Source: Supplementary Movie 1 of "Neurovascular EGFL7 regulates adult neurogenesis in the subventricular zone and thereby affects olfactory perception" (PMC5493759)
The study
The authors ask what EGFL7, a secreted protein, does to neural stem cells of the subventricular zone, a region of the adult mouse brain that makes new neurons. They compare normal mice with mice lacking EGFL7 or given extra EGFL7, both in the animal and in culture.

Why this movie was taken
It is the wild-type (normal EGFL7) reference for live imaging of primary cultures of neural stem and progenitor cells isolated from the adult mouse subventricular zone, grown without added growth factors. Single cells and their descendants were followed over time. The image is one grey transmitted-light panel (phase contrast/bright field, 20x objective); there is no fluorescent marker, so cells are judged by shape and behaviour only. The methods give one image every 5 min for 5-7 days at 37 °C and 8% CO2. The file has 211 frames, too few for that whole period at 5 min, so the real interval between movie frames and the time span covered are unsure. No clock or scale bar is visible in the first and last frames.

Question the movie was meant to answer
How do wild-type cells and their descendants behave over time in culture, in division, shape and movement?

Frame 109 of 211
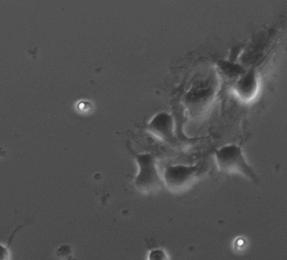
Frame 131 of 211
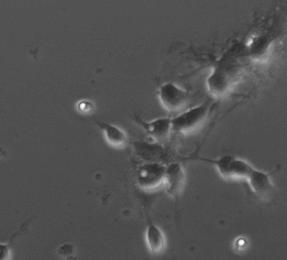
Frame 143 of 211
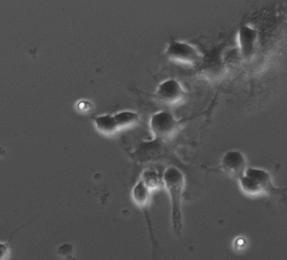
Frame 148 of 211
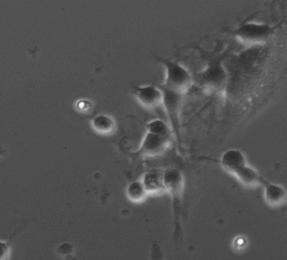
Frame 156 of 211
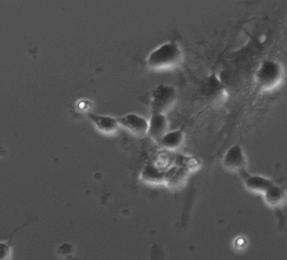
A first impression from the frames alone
One spot stays occupied by a cell body for about half the movie while nearly every other cell relocates. Seen: in every sampled frame from 103 to 211 a cell body sits within a few pixels of the same place, while cells elsewhere move many cell lengths. A tail or stout link often runs from it in the same diagonal direction (115-121, then 156-211), and at 190-192 a cell slides along that link. My notes describe partner exchange in the trio but miss this site fidelity. Inference: the cell may hold a stable adhesion, or cells may reuse an adhesive patch or matrix track laid down earlier, so that a place is remembered rather than a cell. Alternatively, one unusually sessile cell is present throughout. A small fixed granule lies nearby, so a local substrate defect is possible.

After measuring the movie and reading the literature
One cell stays put while its neighbours move
In one culture of mouse brain stem-cell descendants, one place stays occupied for half the movie, at least from frame 132 because a single slow cell hardly moves while faster neighbours slide up to it and leave.

The first reader's observation is real, for one site in one movie. A body centre lies within 8 px of the place in 98 of 109 frames, against an interior mean of 7% and 50-57% at the next live-cell sites. I looked at all 11 missed frames: none shows an empty site, and in each a body overlaps or borders the circle. Residence is 86-98 frames here and at most 46 elsewhere. Drift and repeated frames do not explain it.

The evidence does not show that the place is special. Walks with the neighbours' larger steps never stay so close (0 of 5000), so this cell is clearly slower than its neighbours. But once localisation noise is removed, a slow random walk is as tight in 6-12% of runs, and in frames 107-120 the motion is fully compatible with random wandering. The soma also shifts about 10 px overall. A slow cell is enough; an anchor or adhesive patch is untested.

From 132 to 211 one smooth grey soma can be followed. In the 4 contacts examined closely, a compact bright-edged cell comes against it and leaves again while the grey cell remains. The diagonal link is this cell's own tail, along which neighbours lie and move. Place memory would need different occupants; there is at most one possible change and no vacancy.

That possible change is at 121-123. A triangular cell sits there until 120, a small cell joins it, both round up, and three bodies follow. I infer a division in place with one daughter staying, but the newcomer could have taken over. The area test was inconclusive, and a nuclear label would be needed.

In Movie 2, from mice lacking EGFL7, one similar grey cell stays in a small area over frames 82-130. That is by eye only; the automated scan missed it.

The source paper's live-imaging passages, Fig. 2g-r and searched supplements give lineage, not motility or residence. PMC2780296 already reports still stem and progenitor cells beside moving neuroblasts in slices. What is left is a long single-cell example in dissociated culture, the use of its process by movers, and a possible division in place. Interest is low.

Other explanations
1. Slow random motion of one weakly motile cell, with no special hold (about 40%; compatible with the best explanation, which needs only slowness). For: noise-corrected null 6-12%, MSD rising in 107-120. Against: own-step null 0 of 4000 in 132-211, which noise can explain.
2. A remembered adhesive patch reused by different cells (about 7%). For: the place stays occupied through 121-123. Against: at most 1 possible change of occupant in 109 frames, 0 vacancies, movers leave again, about 10 px creep.
3. Substrate defect or granule (about 4%). For: a small fixed granule about 40 px away. Against: no contact with the soma, and the cell moves relative to fixed debris. The substrate itself was not tested.
4. The newcomer of 121 replaced the original cell (about 25%; compatible with the best explanation after 132). For: in 123 the two lower-right bodies could be sisters. Against: in 124 the small haloed cell with a process to the group is again beside the grey one.
5. Held by neighbours through its tail (about 25% as a contributor). For: the tail ends on another cell and the soma creeps that way. Against: also nearly still at 132-145, before the long link.
6. Registration artefact or repeated frames: excluded.

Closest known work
Nearest: PMC2780296 (opened, passages read). Adult mouse SVZ stem cells and Mash1+ progenitors are stationary while neuroblasts move. Same: still and moving cells side by side. Differs: slices, 1-2 h, known markers. What is left as new: one unmarked cell staying about 80 frames in a dissociated culture, its process used by movers, and a possible division in place.
PMC4779908 (opened): review of this culture method; young neuroblasts are highly motile soon after division, and slice chains can be immotile for long periods. No single-site residence in the passages read.
PMC12140228 (opened): neuroblasts alternate resting, with soma anchored, and moving; tens of minutes, not days.
PMC8257581 (opened): cells are drawn back to their own footprints; a model for place memory, but here there is a stay, not returns.

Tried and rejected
Pixel-darkness occupancy was dominated by edge debris and replaced by blob centres. Dark area, to test halving at division, was inconclusive because touching cells merge. The automated residence scan of Movie 2 found mainly debris and crowded late cells (longest new clonal site 38 frames) and missed the grey cell. My first reading that chance slow motion was excluded was withdrawn: the null first used had the faster neighbours' steps, and the noise-corrected slow null is not rejected.

